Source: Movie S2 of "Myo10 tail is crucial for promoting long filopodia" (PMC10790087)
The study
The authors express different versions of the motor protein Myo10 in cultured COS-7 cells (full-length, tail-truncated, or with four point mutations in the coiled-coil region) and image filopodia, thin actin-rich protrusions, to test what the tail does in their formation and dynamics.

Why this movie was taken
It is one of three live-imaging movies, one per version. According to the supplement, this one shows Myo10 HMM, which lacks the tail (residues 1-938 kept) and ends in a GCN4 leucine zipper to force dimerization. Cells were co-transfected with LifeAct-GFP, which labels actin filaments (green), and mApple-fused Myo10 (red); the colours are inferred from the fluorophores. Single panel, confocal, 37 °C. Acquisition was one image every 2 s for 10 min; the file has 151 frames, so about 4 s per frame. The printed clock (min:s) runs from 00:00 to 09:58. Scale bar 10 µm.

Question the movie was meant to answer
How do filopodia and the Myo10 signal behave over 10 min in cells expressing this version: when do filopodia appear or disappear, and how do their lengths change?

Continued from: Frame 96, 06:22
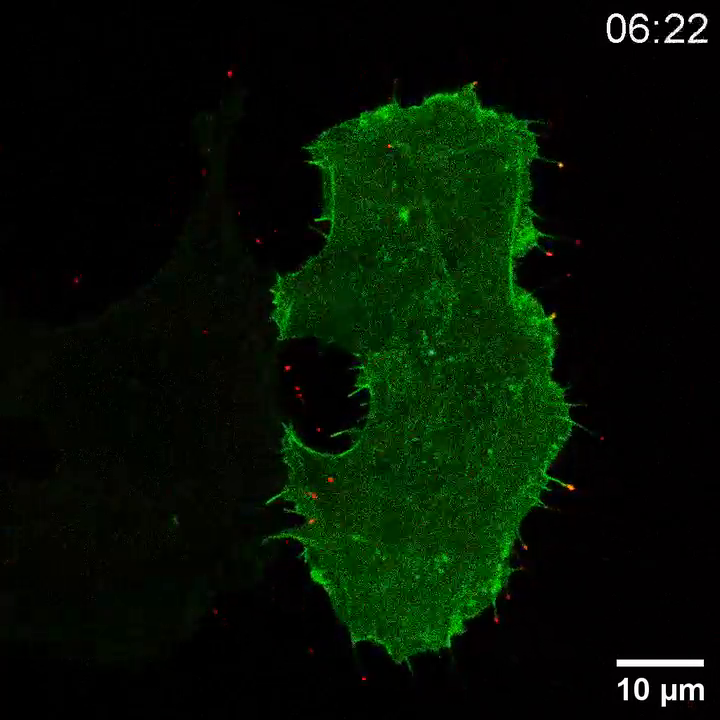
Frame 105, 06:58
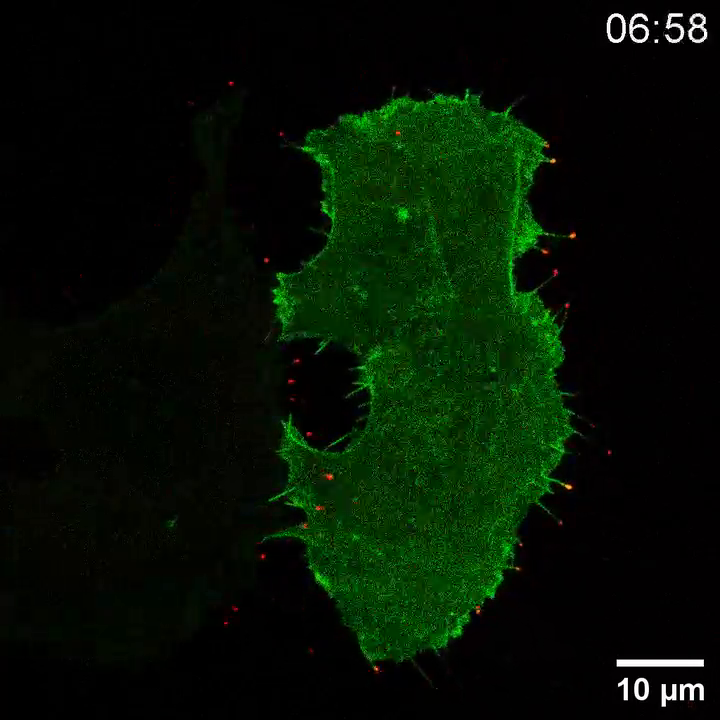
New filopodia are now showing at the upper-left corner and on parts of the right side, while others draw in. At the upper-left corner, a Myo10 HMM cap appears about 1.5 µm beyond two short shafts at 06:46, within one 4 s step, and then drifts sideways; it now lies about 2.5 µm from the edge. Rapid extension or entry into focus could explain so sudden an appearance. On the upper convex edge, the cap that had lain at the cortex fades by about 06:38. A separate tip just below it is visible from 06:26 and swings upward on a curved shaft, now roughly 2 µm out.

On the concave right side, a distant Myo10 spot brightens and its shaft becomes clear by 06:42 with little change in reach; bundle thickening with motor loading, or entry into focus, could explain both. The tip below draws back about 1.5 µm yet brightens, again uncoupling cap strength from growth. At the bottom, an uncapped shaft lengthens to about 3.5 µm, while the capped filopodium beside it shortens as its tip retreats and the edge advances.

Over the upper cell body, a Myo10 spot swings about 3 µm sideways, then back. That reversal favours a sweeping dorsal filopodium over steady transport, if this is the spot followed earlier.

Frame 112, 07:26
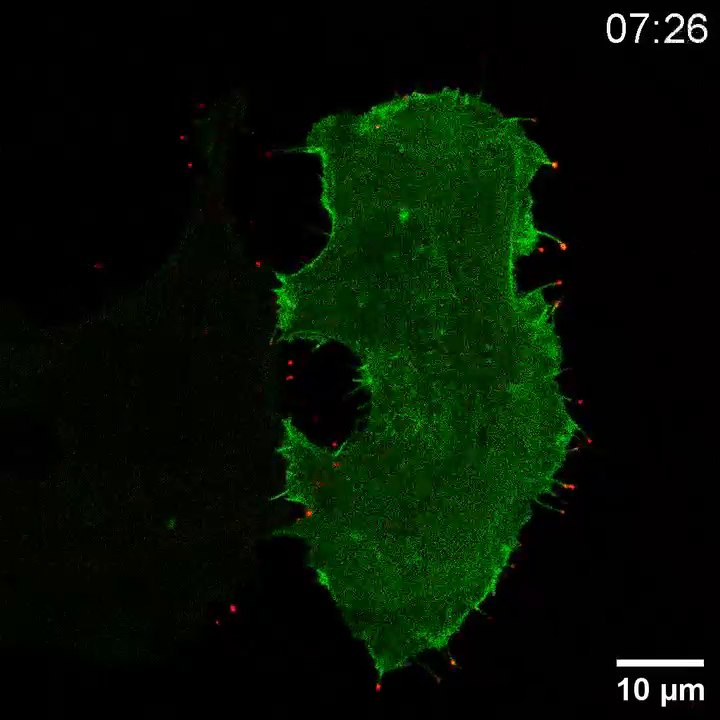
Filopodia at the cell's corners are now lengthening or regaining caps, while several along the convex edge pivot or retract. At the upper-left corner, the Myo10 HMM-tipped filopodium reaches about 3.5–4 µm. Its tip moves outward by about 1.3 µm and sideways by a similar distance, closing up on a parallel shaft, while the corner itself hardly moves, so the gain is mainly real reach. Its cap then dims without collapse. At the upper-right corner, an uncapped shaft swings outward and shows a cap by 07:18, through motor loading or entry into focus.

On the upper lobe, close tips become one bright cap by 07:14, probably by zippering. Below, a straight filopodium becomes curved while its cap persists, perhaps because lamellar flow drags its base.

The bottom-corner filopodium reverses its earlier retraction, its capped tip moving out about 2 µm, and another Myo10 tip appears farther along the lower edge by 07:18. More Myo10 spots also appear around the dim neighbour's upper process, suggesting renewed protrusion there.

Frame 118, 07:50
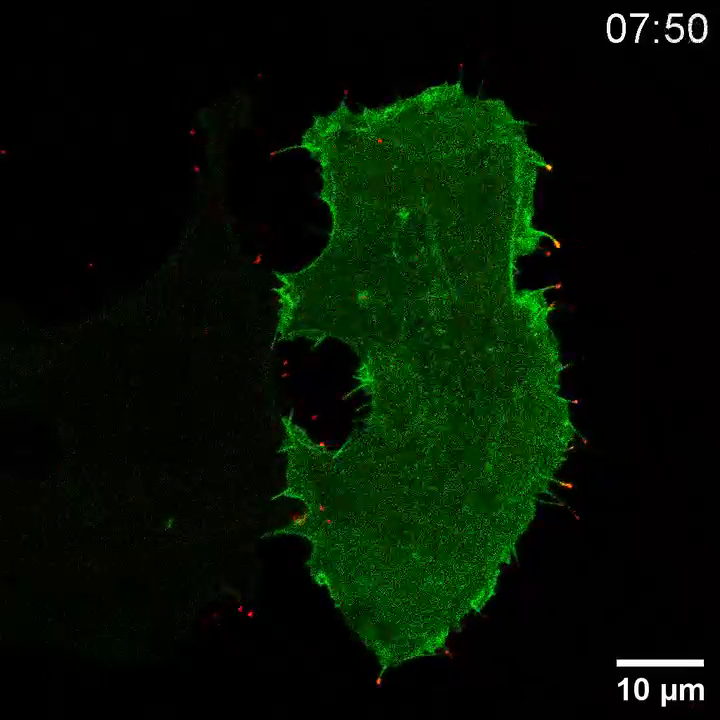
Small peaks along the top are turning into filopodia, while the upper-left filopodium bends and loses a little reach. The upper-left tip shifts sideways and draws back by about 0.5 µm as the corner moves out by no more than that, leaving roughly 3–3.5 µm exposed. The Myo10 HMM cap becomes clear again by 07:38 without tip advance, so the earlier dimming may have been a brief motor loss or defocus.

At the upper-right corner, a capped tip moves outward and upward by about 2 µm until 07:38, fading as it goes. By 07:42 the cap is gone, leaving a short shaft, as if the filopodium collapsed or its distal part left focus. Along the top, Myo10-tipped filopodia project from two of the rising peaks by 07:50, again suggesting that lamellar actin is gathering into bundles.

On the convex edge, a faint tip reaches about 1.5 µm farther while its brighter neighbour barely moves, so cap strength still predicts growth poorly. The Myo10 spot over the upper body swings sideways and back while shifting inward, which again fits a sweeping dorsal filopodium.

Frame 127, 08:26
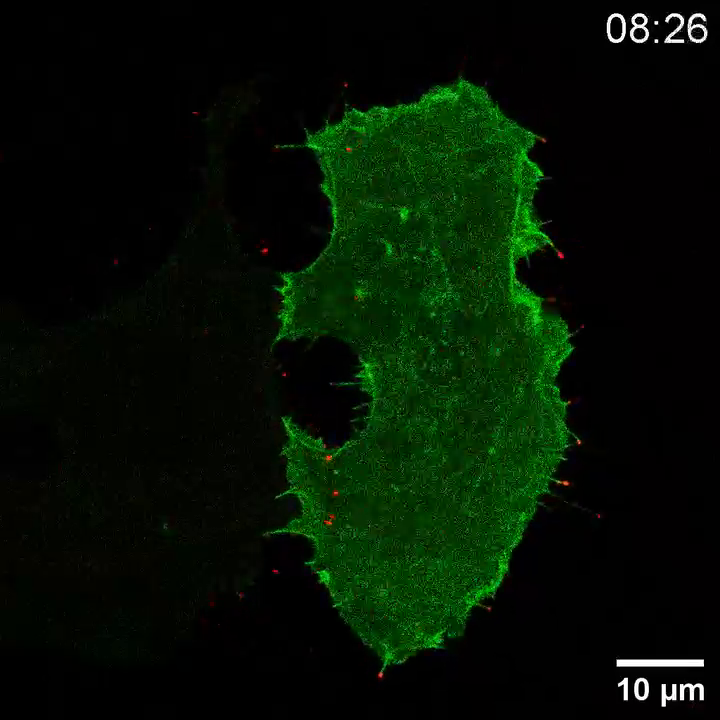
Edge advance is now absorbing filopodia along the right side, while one thin filopodium keeps growing lower down. On the upper convex edge, the lamella pushes out by about 2 µm, and the capped filopodium in the notch above it fades and loses its clear shaft only after 08:18. The strongly capped filopodium on the upper lobe also loses its Myo10 HMM after 08:18, as the edge fills in around its shaft; motor detachment or defocus could explain either loss.

Lower on the convex edge, a faintly capped tip advances fairly steadily by about 2.5 µm, reaching 6–7 µm. At roughly 4 µm/min, barbed-end assembly must be outpacing retrograde flow there, while its brighter neighbour barely moves. Inside the gap, an uncapped LifeAct shaft also lengthens and swings.

The upper-left filopodium pivots by about 1 µm without lengthening. The Myo10 spot over the upper body travels about 3.5 µm toward the left edge, pausing midway, so transport by another route remains possible.

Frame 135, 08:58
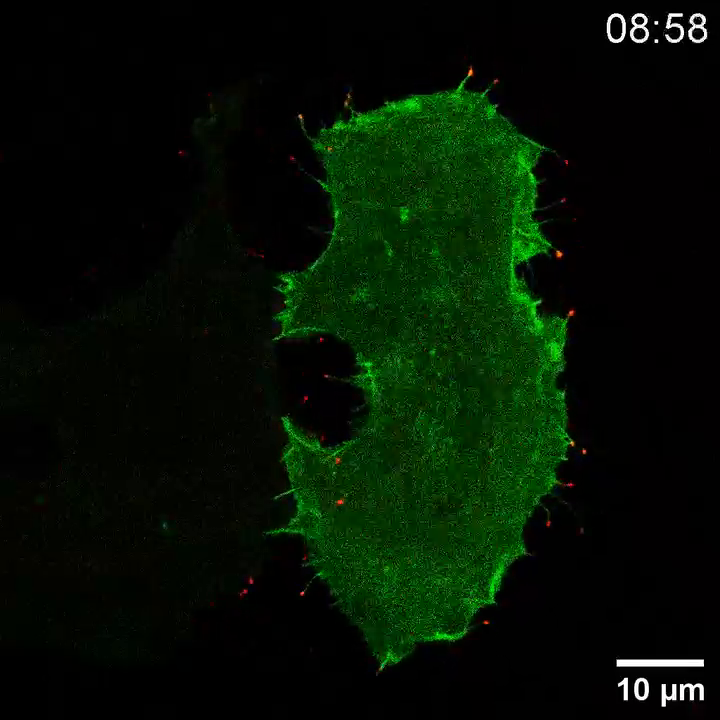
Filopodial growth has returned around the upper cell, ending the spell in which edge advance was absorbing protrusions. At the upper-right corner, a capped tip moves out and downward by about 3.5 µm, mostly before 08:46, leaving a thin shaft and a dimmer cap. On top, a Myo10 HMM cap appears at the peak by 08:42 on a shaft that reaches about 2.4 µm; the receding edge contributes part of that length. Just below the corner, a tip about 3 µm out is clear from 08:38.

The upper-left filopodium swings upward at similar length, losing its clear cap and then showing a bright one by 08:54. A 5 µm filopodium appears below it within 8 s, more likely by pivoting into focus than by growth.

Conversely, the long lower-convex filopodium shortens to about 5 µm after 08:38, so its steady extension has reversed. In the gap, the formerly uncapped shaft gains Myo10 with little lengthening. The spot over the upper body stalls near the left edge after 08:42.

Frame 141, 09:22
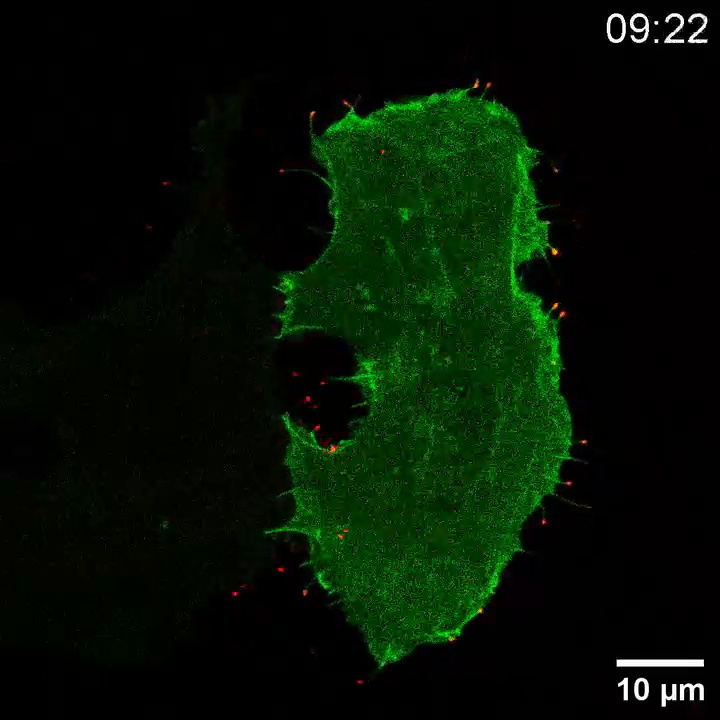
Retraction and absorption now dominate along the top and upper right, while extension continues at a few other sites. At the upper-right corner, the capped tip draws back by about 1.5 µm and the pointed edge beneath it withdraws too, reversing recent growth. On top, the tallest filopodium shortens to roughly 1 µm with its Myo10 HMM cap still bright. At the lower right, a tip reaches the cortex as the edge smooths.

Conversely, the bottom-corner tip advances by about 2.5 µm. At the upper left, the lower filopodium swings outward and bends, reaching about 6 µm; its cap dims after 09:06 and is clear again at 09:22, so its reach does not track cap brightness. At the top of the convex edge, a second bright cap appears beside an existing one at 09:06 on its own shaft, without the first dimming, so a separate filopodium probably came into view. The long lower-convex shaft swings upward and ends without a clear cap.

The upper-body spot leaves the left edge and travels about 6 µm inward, fastest at the end. This reversal fits a sweeping dorsal filopodium, but the long run keeps transport possible.

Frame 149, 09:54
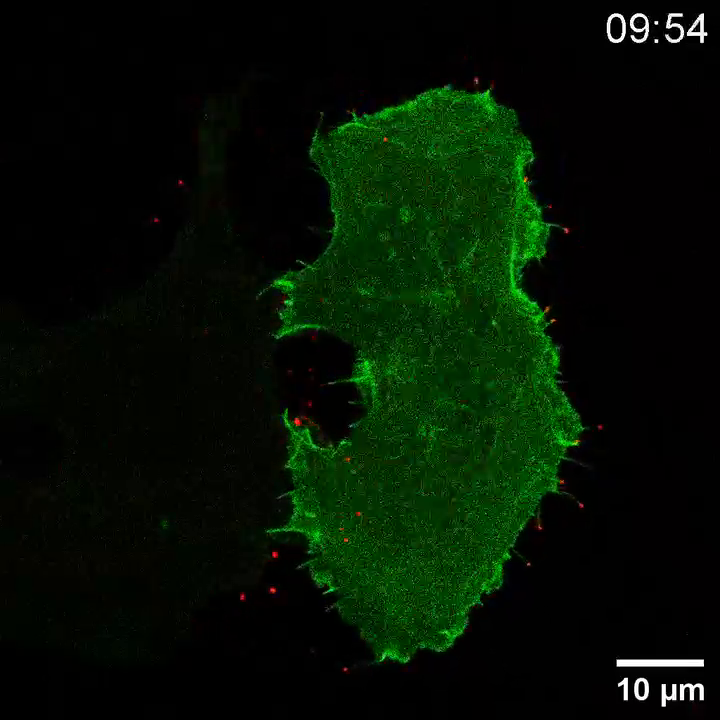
Filopodia are still being replaced site by site as the recording ends, with little sign of a settled length. At the upper right, a Myo10 HMM-capped tip draws back about 3 µm and reaches the cortex by 09:50, fastest after 09:38, still carrying its motor. Just below, a faint cap brightens by 09:34 on a clear shaft of about 2 µm, then holds, while the lobe's strongest cap vanishes after 09:42 through detachment or defocus.

The convex edge advances and absorbs one capped filopodium, and another tip appears beyond it. The long lower shaft draws back about 1 µm yet regains a cap. Below it, a new capped filopodium reaches about 2.5 µm.

At the upper left, the 6 µm filopodium disappears within 8 s, probably by leaving focus. The corner shaft outlasts its clear cap.

Myo10 in the gap shifts toward the dim neighbour, perhaps as several tips retract. The upper-body spot shifts sideways and back, favouring a sweeping dorsal filopodium.

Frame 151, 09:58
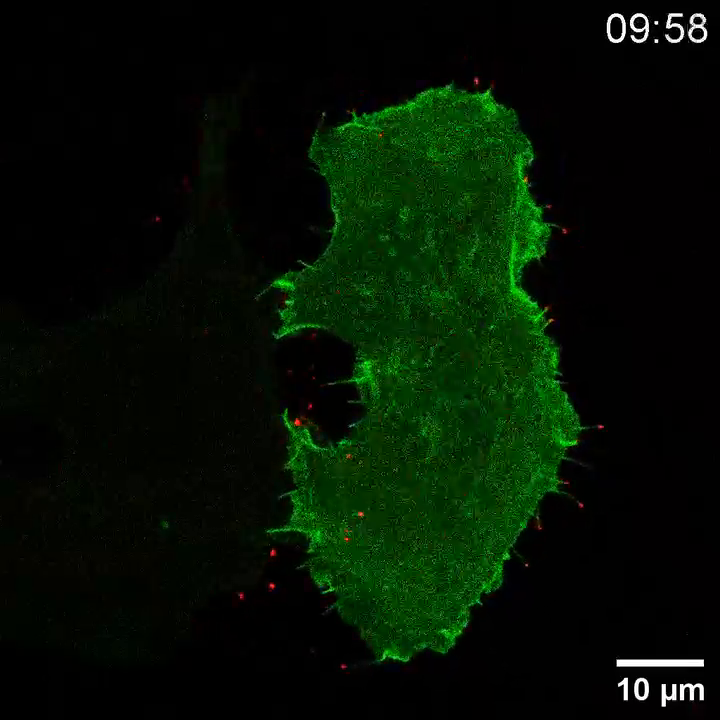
In these last 4 s the filopodia barely change length, as expected when most tips move only a few micrometres per minute. On the convex edge, LifeAct now shows a shaft joining the farthest Myo10 HMM tip to the cell, which supports reading that isolated spot as a filopodium. A cap on the edge just below fades, while another tip lower down moves out about 0.5 µm. The upper-body spot shifts about 0.8 µm and dims, which does not decide between a sweeping dorsal filopodium and transport.

Over the whole movie, capped tips mostly lie 1–4 µm from the edge, and a few reach 6–7 µm. Between brief extensions or reappearances most are drawn steadily inward, at about 1 µm/min. The zipper-dimerized motor reaches and holds tips without its native tail, yet cap brightness predicts growth poorly, so actin assembly, retrograde flow and lamellar advance probably set length. What the tail adds needs comparison with the full-length version.

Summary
This COS-7 cell maintains filopodia by renewing them one at a time. Each is an actin bundle, shown by LifeAct. From other work, its length reflects barbed-end assembly at the tip against retrograde flow, and Myo10 walks toward barbed ends. Here, Myo10 HMM, dimerized by its zipper, caps many tips from 00:00, so the native tail is not needed for tip localization.

The prevailing motion of capped tips is inward. Along the top and right sides, tips followed for about half a minute or more were drawn in at a median of about 1 µm/min, as if retrograde flow usually outpaced assembly. Short bursts or sudden appearances restore reach: a faint tip ran out about 3 µm past an older cap (03:22–03:34), a thin one advanced 2.5 µm by 08:26, and the upper-right tip advanced about 3.5 µm by 08:58. Others collapsed with motor still aboard (04:22, 04:42, 09:50). Retraction dominated the upper right around 06:22, edge advance absorbed protrusions around 08:26, growth returned by 08:58, and withdrawal followed by 09:22. At 09:58 capped filopodia remain, mostly at other sites than at 00:00, with no sustained trend in length.

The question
The movie answers partly. Filopodia appear and disappear throughout, asynchronously. Capped tips lie a median 1.6 µm from the edge, mostly 1–4 µm, with a few at 6–7 µm. Myo10 HMM often stays at tips through growth and retraction, but caps also dim, vanish or return, as at 07:26–07:38.

Tracked the same way, the single full-length and coiled-coil-mutant cells had tips that drifted inward more slowly (about 0.2 and 0.3 µm/min), although full-length tips lay at similar distances from the edge. This fits reports that filopodia made by tailless dimers are short and unstable [PMC5346999, PMC5651867], and suggests that the tail stabilizes tips. One cell per version cannot establish it. Defocus, pivoting, dim shafts and early compression make many births, losses and cap changes uncertain, so true filopodium lifetimes were not determined.

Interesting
1. Cap brightness predicts growth poorly. Across tracked tips, brightness and outward speed are only weakly and negatively related; faint tips extend (08:26) and bright ones retract (01:58, 09:22). In U2OS cells, speeds of tips carrying full-length Myo10 also fall as its amount rises [PMC11527427]. Moderately sure, because focus affects brightness. Volumetric imaging with a tip polymerase marker such as VASP, correlating both with tip speed, would test this.

2. Extension can restart beyond a stalled cap. At 03:22–03:34 and 05:18–05:34 a dim tip moved out while the older cap stayed behind and faded, as in second-phase elongation of full-length Myo10 [PMC11527427]. If so, it may not need the tail. Not sure, because a neighbouring bundle entering focus looks similar. Fast z-stacks resolving both shafts would test it.

3. Edge movement changes filopodial length without matching tip motion. The edge rose about 1 µm around a top filopodium by 03:46 and advanced nearly 2 µm on the upper convex side by 08:26, absorbing caps. Fairly sure of the geometry, less of the cause. Tracking tip and base separately, with and without Arp2/3 inhibition, would test it.

4. A Myo10 spot over the upper cell body moves in bursts and reverses (05:10–05:34, 06:58, 09:22). It is more likely a sweeping dorsal filopodium than a transported structure, but its identity is uncertain across gaps. Fast z-stacks with a membrane marker would distinguish these.

